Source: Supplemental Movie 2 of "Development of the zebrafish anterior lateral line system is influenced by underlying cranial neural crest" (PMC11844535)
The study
The authors image the developing head of living zebrafish embryos to follow the anterior lateral line, whose sense organs (neuromasts) and nerves come from cranial placodes, and test whether cranial neural crest has any role in its development.

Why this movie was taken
It is part of the basic description of normal development, with no ablation drug. The embryo is Tg(cldnB:GFP;dRA:GFP;cldnB:H2A-mCherry). Yellow is cldnB:GFP (membranes of lateral line, other placode and epithelial cells) plus dRA:GFP (lateral line). Magenta is H2A-mCherry in nuclei of lateral line and epithelial cells; it does not mark neural crest. Single merged panel, confocal maximum projections, lateral view, anterior left, covering the region between eye and otic vesicle. About 25 to 42 hours post fertilization, 28 °C; 195 frames, interval not stated. No clock or scale bar in the frames.

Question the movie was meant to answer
How do the anterior lateral line primordia and neuromasts around the eye and ear form, and where and when?

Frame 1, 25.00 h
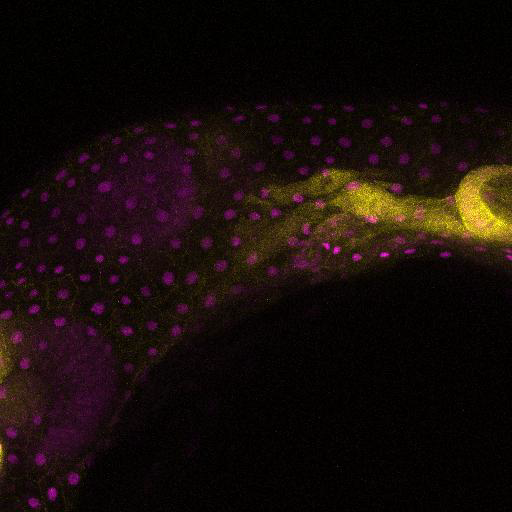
The anterior lateral line is a set of sense organs on the fish's head that detect water movement. It arises from ectodermal placodes just in front of the ear, which produce both sensory neurons, gathered in a ganglion, and primordia that spread over the head and form neuromasts, rosettes of mechanosensory hair cells ringed by support cells. In the trunk, the posterior primordium migrates as a cohesive group guided by chemokine and deposits neuromasts behind it. How the head primordia extend and divide is less well described, and this undisturbed embryo will show where and when they do so.

At 25 h the placodal tissue has already begun to spread. A dense mass strong in cldnB:GFP and dRA:GFP adjoins the otic vesicle, whose bright epithelium curves behind it. From its front, one stream reaches forward dorsally and a fainter, broader one slopes down toward the eye, probably the future supraorbital and infraorbital lines. Their continuity with the mass suggests collective extension, though a single frame cannot show movement. No discrete neuromasts are evident yet. The evenly spaced H2A-mCherry nuclei across the head mostly belong to overlying skin. Neural crest is unlabelled, so its contribution cannot be judged here.

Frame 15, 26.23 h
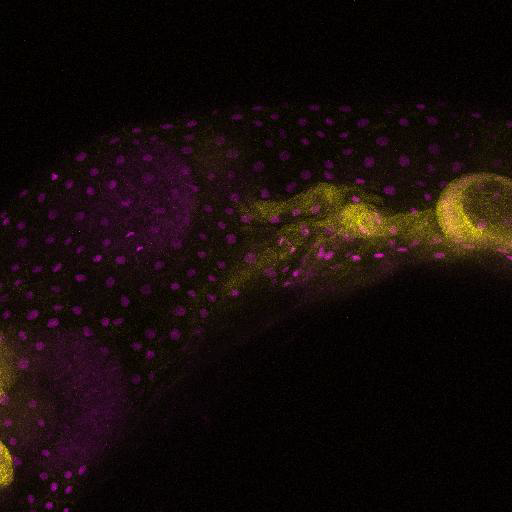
Over this hour the placodal tissue reorganises more than it advances. The dense part in front of the ear tightens into a rounder cluster strong in cldnB:GFP and dRA:GFP, while the tissue linking it to the otic vesicle dims. Cells are probably packing together there, as a nascent ganglion or a compact primordium; these reporters alone cannot say which. The dorsal stream's tip hardly gains on the cluster. The lower stream stands out more clearly toward the eye, but any real extension is small, and neither has formed a neuromast.

The otic vesicle also comes closer to both the cluster and the eye. This fits the head straightening known at this stage, so position in the field is a poor measure of migration.

Skin cells divide repeatedly: H2A-mCherry nuclei condense into bars and separate into pairs, leaving smaller, more crowded nuclei. This is probably how the epidermis keeps covering the growing head, and is not evidence of lateral line proliferation.

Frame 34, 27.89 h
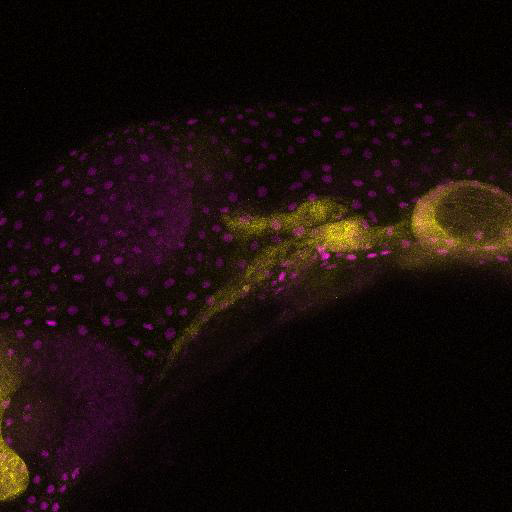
The lower stream now clearly extends, growing as a tapered strand along the ventral edge of the head to just behind the eye. Its tip moves forward progressively, more slowly toward the end, and far exceeds the shift of the ear and cluster, so head straightening cannot explain it. As it lengthens, the broad, diffuse sheet narrows and its cldnB:GFP/dRA:GFP signal sharpens, probably because cells migrate collectively and draw into a file. Brightening reporter may help reveal the tip. The course fits the proposed infraorbital primordium.

The dorsal stream becomes denser, but its tip barely outpaces the cluster, so the two branches advance on different schedules. The cluster stays behind as a compact mass while its link to the otic vesicle thins. That argues against a migrating primordium, but it suits a ganglion and a neuromast that forms in place equally well; the otic neuromasts are reported to arise close to the anterodorsal primordium in this way [PMC12824826].

Skin cells above the placodal tissue divide in a burst around 26.75 h, leaving smaller, more crowded nuclei. No neuromast has formed.

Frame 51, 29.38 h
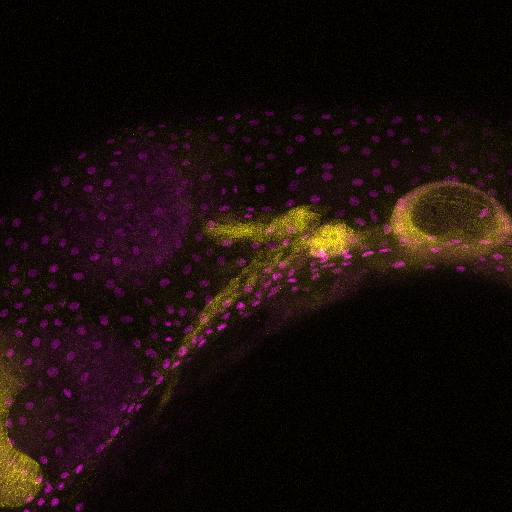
Both branches are condensing. The dorsal stream, loose at 27.9 h, draws into a narrow, smooth-edged rod with strong cldnB:GFP/dRA:GFP, and its base rounds into a knob separated from the cluster by a cleft. Its tip gains only slightly on the cluster, so cells are probably packing and aligning more than travelling. The brightening probably reflects this packing or reporter build-up, but the imaging change below may add to it.

The lower stream still leads. Its tapered tip continues ventrally behind the eye until about 28.4 h, then nearly stalls. It runs past the edge of the imaged skin, yet it keeps a narrow and nearly constant distance from the eye's posterior margin, so it is probably following the rim of the eye as an infraorbital primordium would.

The cluster stays rounded as the ear draws nearer, consistent with a ganglion or a neuromast forming in place. The many nuclei along the ventral margin appear abruptly by 28.7 h, too fast for division, so the imaged depth probably changed. No neuromast is evident.

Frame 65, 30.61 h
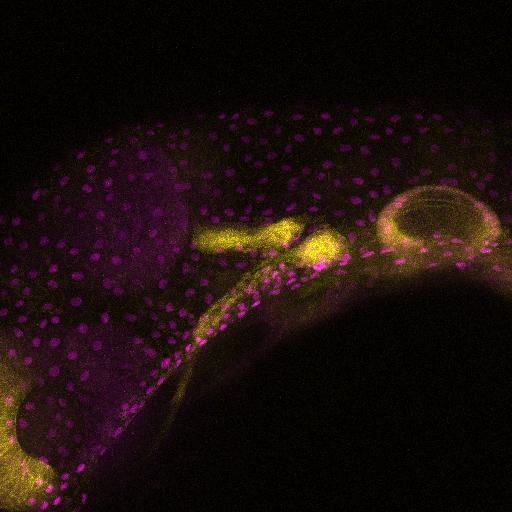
The lower stream is becoming two parts. Behind the eye its cells thicken into a short, broad column, brighter in cldnB:GFP/dRA:GFP, and beyond this a thin strand resumes advancing after its earlier near-stall. The strand's dim end travels nearly three times as far as the cluster, and it bends forward, starting to follow the eye's margin toward its underside. This strengthens the infraorbital assignment. The timing agrees too: an infraorbital primordium migrates during the second day, whereas the hyomandibular neuromasts of the jaw line form in place and are reported only by about three days [PMC12824826]. The column may be followers gathering behind the leading cells. The strand itself could be narrow leading cells or processes; the membrane signal cannot tell.

The dorsal stream thickens into a denser, blunter rod. Its tip moves forward only as far as the cluster does, so this is compaction without real migration, probably by cell packing or proliferation. The cleft between its base and the cluster deepens as the two become separate bodies. The ear keeps approaching the eye, and scattered skin cells still divide. No neuromast is evident yet.

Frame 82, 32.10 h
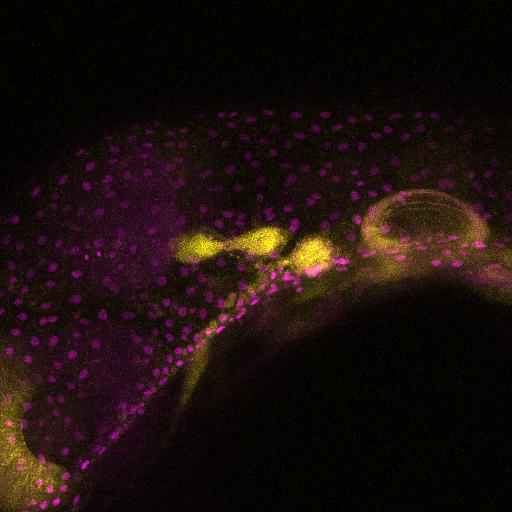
The dorsal primordium divides into two compact groups of cells. A waist midway along the former rod deepens from about 31.3 h, until only a thin bridge links the rounded masses, both still strong in cldnB:GFP/dRA:GFP. Cells probably draw toward two centres through adhesion and local packing, leaving few between them. The pinching is already accompanied by travel: the front group moves nearly three times as far as the cluster and the rear group about twice as far, so both pull forward while the gap between them opens. The groups could be proneuromasts or separate primordia; no rosette is resolved. Small bright specks beneath the bridge may be cells or fragments left behind.

Ventrally, the column behind the eye thins and dims as the strand beyond the skin margin broadens, probably because followers move into the strand, although a change in depth could contribute. Ahead of the bright part, a dim, thin file keeps advancing and now curves forward beneath the eye, as an infraorbital line should. The cluster stays round and sharply separate.

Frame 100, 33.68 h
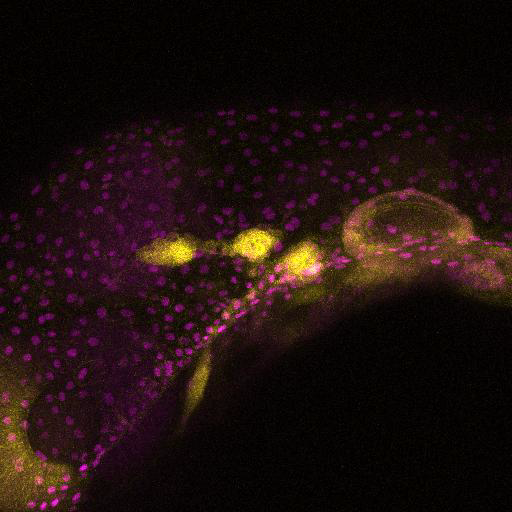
The front half of the dorsal primordium is now migrating. It advances steadily toward the eye, roughly three times as far as the rear group, which moves only with the cluster. Head straightening therefore cannot explain the widening gap, and the earlier pinching looks like the prelude to separation. The moving group has a dim, tapered front and a dense, bright rear, suggesting spread leading cells ahead of packed followers. Behind it the bridge stretches into a thin, beaded trail, probably cells left between the groups, as interneuromast cells are in the trunk, though axons could contribute. The course fits a supraorbital primordium.

The rear group rounds up and stays behind, which would suit a proneuromast left in place; no rosette is clearly resolved.

Ventrally, cells gather into a spindle with a narrowed base, at the level of the eye's posterior margin. From its tapered end a very dim file continues forward beneath the eye until it can no longer be told from the tissue there. The spindle is thus probably a condensing part of a longer infraorbital line, with leading cells already out of clear view; the dimmer link behind it could reflect depth.

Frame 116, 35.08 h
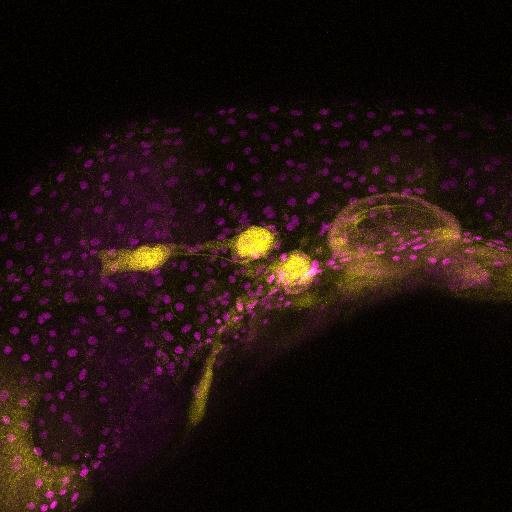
The front dorsal group keeps migrating toward the eye and elongates, while an axon-like fibre now links it back toward the cluster. Its leading edge advances steadily, about four times as far as the cluster and ahead of its own rear, so the dim leading part broadens and turns blunt while packed followers stay bright. The rear group holds its place even as the ear draws closer, and becomes rounder and smoother. It is probably a stationary proneuromast; otic neuromasts are reported to form in place close to the primordium [PMC12824826]. No rosette is resolved.

Behind the migrating group, the trail separates into a thicker band reaching the rear group and a finer thread passing beneath it toward the cluster. In the trunk, sensory axons accompany the primordium, so the thread is probably a nerve, though a drawn-out cell process is possible. It does not show that the cluster is the ganglion, because axons could pass under or beside the cluster to a deeper ganglion.

Ventrally, the spindle slims and its bright end becomes blunter, moving little more than the cluster. A narrow neck still joins it to the cells behind, so the separation I suggested at 33.7 h is not supported.

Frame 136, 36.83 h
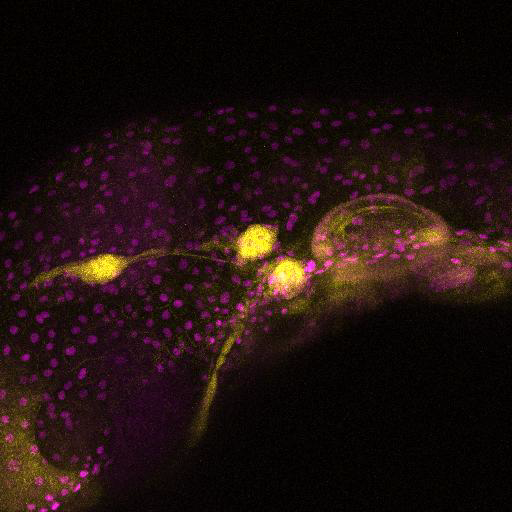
The dorsal primordium is still migrating as a cohesive group, and its leading cells are now stretching out in front. The tip advances much farther than the dense rear, while the cluster shifts only slightly. The blunt front from 35.1 h becomes a long, tapered strand curving along the eye's dorsal side, supporting a supraorbital identity. Leading cells probably crawl ahead in a narrow file while compact followers catch up, although the strand could include long cell processes.

The fine thread to the cluster lengthens without breaking as the group moves away. Axons extending with their target would explain this, but a stretched cell process remains possible. The thicker trail probably contains cells strung out behind the migrating group. The rear group still does not migrate, and its speckled interior shows no clear rosette.

Ventrally, the link to the cluster becomes a clearer, brighter cord, while the spindle slims, its neck shifts away from the ear and its faint tip gains modestly. Followers are probably entering and extending this line, which argues further against separation.

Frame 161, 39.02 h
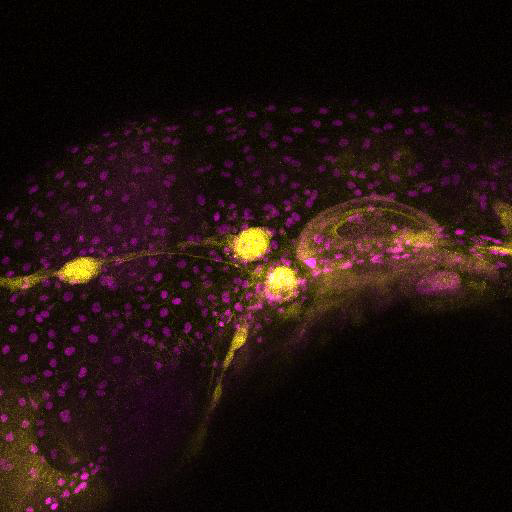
The migrating dorsal primordium is now resolving into a compact group and a leading part ahead of it. Its dense portion rounds into a smooth oval with a narrow neck in front, while the leading strand thickens and passes out of view by about 38 h. The oval still advances along the eye, about three times as far as the cluster, so it has not been deposited; it may be a proneuromast beginning to form. The fine thread to the cluster stays intact and lengthens, again suggesting a nerve, while the trail above it thins. The rear dorsal group remains stationary, without a clear rosette.

Ventrally, the infraorbital strand breaks into swellings. From 37.5 h one forms near its base, brightens strongly and stays put, while a smaller bead beyond it hardly moves and the cells between them thin out, probably as cells gather into separate clumps. Farther on, a dim swelling becomes distinct from about 37.8 h and drifts away along the underside of the eye, probably the leading cells of this line seen out of focus. A fine fibre alongside could be their nerve. The link to the cluster dims, so the continued entry of followers I proposed at 36.8 h now looks less likely, though depth may contribute.

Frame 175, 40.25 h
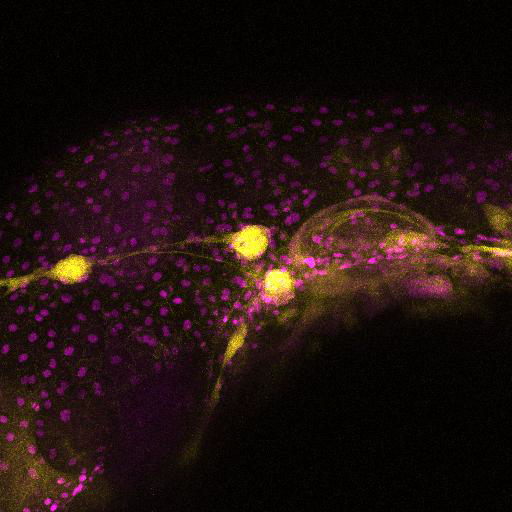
The leading dorsal group is slowing and rounding up, as expected if it is settling as a neuromast. Its oval shortens toward a circle and moves only about twice as far as the cluster, against about three times before. Most of that gain comes before about 39.8 h, after which it hardly moves. The strand ahead thins next to it while a forked, brighter part remains farther forward, probably because leading cells keep pulling away and leave the compact group behind. In the trunk, neuromasts are deposited in this way, but no rosette is resolved and full arrest is not yet shown. The fine thread to the cluster stays intact, and the rear group stays put, its bridge tapering smoothly.

Ventrally, the basal swelling becomes a fuller spindle and shifts only about as much as the cluster, so its cells are probably condensing in place. The smaller bead stays where it was and dims, weakening my suggestion of a second clump. The dim swelling at the far end keeps drifting along the underside of the eye, so leading cells are probably still moving on while followers settle.

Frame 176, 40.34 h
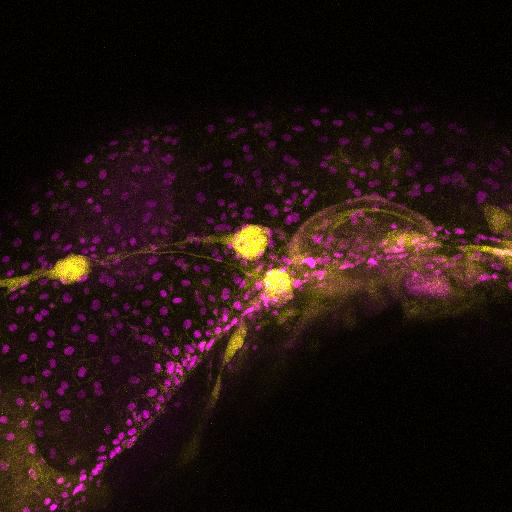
The lateral line itself does not visibly change in these few minutes. The leading dorsal group, the rear group and the cluster keep their places and shapes, and the fine thread to the cluster stays intact. The leading group's near-standstill continues, but this is too short an interval to show arrest.

The dense row of H2A-mCherry nuclei along the ventral margin of the head appears all at once, while nuclei at the dorsal edge drop out. Neither division nor migration could do this so fast, so the imaged depth probably shifted, bringing in skin that curves around the ventral side and was already there.

With that shift, the smaller ventral bead looks sharper, a distinct swelling beyond the spindle, and a fine fibre shows beside the strand. The dimming I described at 40.25 h may therefore have been partly depth, and a second clump of cells remains possible. The fibre is probably a nerve, though these markers cannot rule out a thin cell process.

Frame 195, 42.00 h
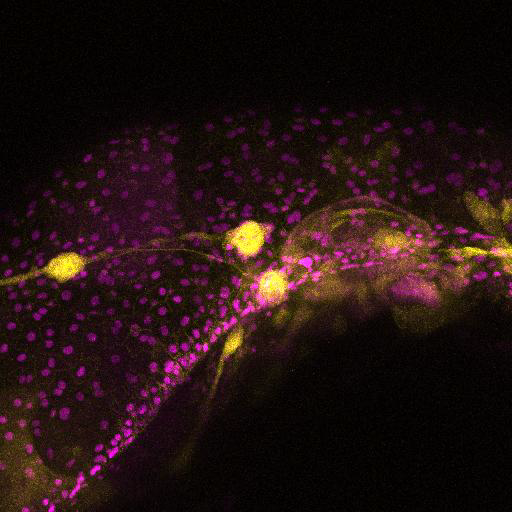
The leading dorsal group has now settled: over nearly two hours it shifts scarcely farther than the cluster, so the earlier slowing has become near-arrest relative to its neighbours. It stays a compact oval, while the forked part ahead has left only a thin strand running on along the eye. This fits deposition of a supraorbital proneuromast as leading cells move on, though no rosette or hair cells are resolved, so I would not call it a mature neuromast.

The fine thread to the cluster persists as a smooth arc while the trail above it fades midway, keeping a short brighter stub at the rear group. Cells there have probably thinned out or retracted; the intact thread still fits a nerve. The rear group also stays put, with a slightly more irregular outline.

Ventrally, the spindle shortens into a teardrop and the bead beyond fades into an even, thin strand, so a stable second clump again looks unlikely there. The dim swelling at the far end persists beneath the eye and still edges forward. Tissue behind the ear keeps moving forward, probably as the head straightens, and carries in a bright tapering band with cldnB:GFP/dRA:GFP, probably the posterior lateral line ganglion or its nerve.

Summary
The anterior lateral line builds head water-motion sensors from placodal tissue in front of the ear. At 25 h this tissue was a dense mass with two forward streams. By 27.9 h the lower stream had extended as a tapered strand behind the eye, while the dorsal stream mainly compacted into a rod by 29.4 h. The rod pinched in two from about 31.3 h. Its front half then migrated along the dorsal side of the eye, trailing cells and a fine thread, probably a nerve. A compact oval formed behind a leading strand by 39 h, slowed by 40.3 h and nearly stopped relative to its neighbours by 42 h. The rear half advanced a little during the pinching, then stayed before the ear. The ventral strand followed the eye's posterior margin, and from about 30 h a dim file curved beneath the eye. Later, cells behind it condensed into a basal teardrop while a dim swelling drifted on ahead. Skin cells divided repeatedly, and the ear approached the eye, probably through head straightening.

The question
Largely answered for place and time, not for mature organs. Placodal tissue in front of the ear forms two primordia by collective extension, compaction and splitting. The dorsal one yields a migrating supraorbital group (from about 32 h) that settles above the eye as a probable proneuromast (39.0–42.0 h), and a stationary group before the ear. The ventral one is most likely infraorbital: it passes behind the eye by 27.9–29.4 h and beneath it by about 32 h, the course this line takes in another movie of the study. In earlier work, supraorbital and infraorbital neuromasts form from migrating primordia by about 1.5 days, and two otic neuromasts form in place nearby [PMC12824826]. The rear dorsal group and the cluster, which stays compact in front of the ear, match those two positions, so the cluster is more likely an otic proneuromast than the ganglion, which may lie deeper. No rosettes or hair cells are resolved, and frame-derived times are approximate.

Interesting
1. The dorsal primordium pinches as its halves start to pull forward (31–32 h), and only the front half keeps migrating. Local cell signalling might set two centres. The sequence is clear, the cause a guess. Single-cell tracking, with FGF or chemokine signalling blocked, would test it.

2. A fine thread reaches back toward the cluster, separate from the cellular trail, and lengthens without breaking (35–42 h). Axons may grow with their target, as in the trunk. I am moderately confident. A neuronal reporter would identify it and show whether it ends at the cluster or passes to a deeper ganglion; cutting it would show whether migration needs it.

3. The ventral line first stretches into a long file, then thickens at a fixed place near its base (37.5–42 h) while leading cells appear to move on beneath the eye. This resembles the elongation and fragmentation of head lines in sharks and many non-teleost bony fishes, whereas zebrafish lines are described as migrating and depositing neuromasts [PMC12586305]. Confidence is low, because the far end is dim and out of focus. Photoconverting the base and following it in full stacks would tell condensation in place from deposition.

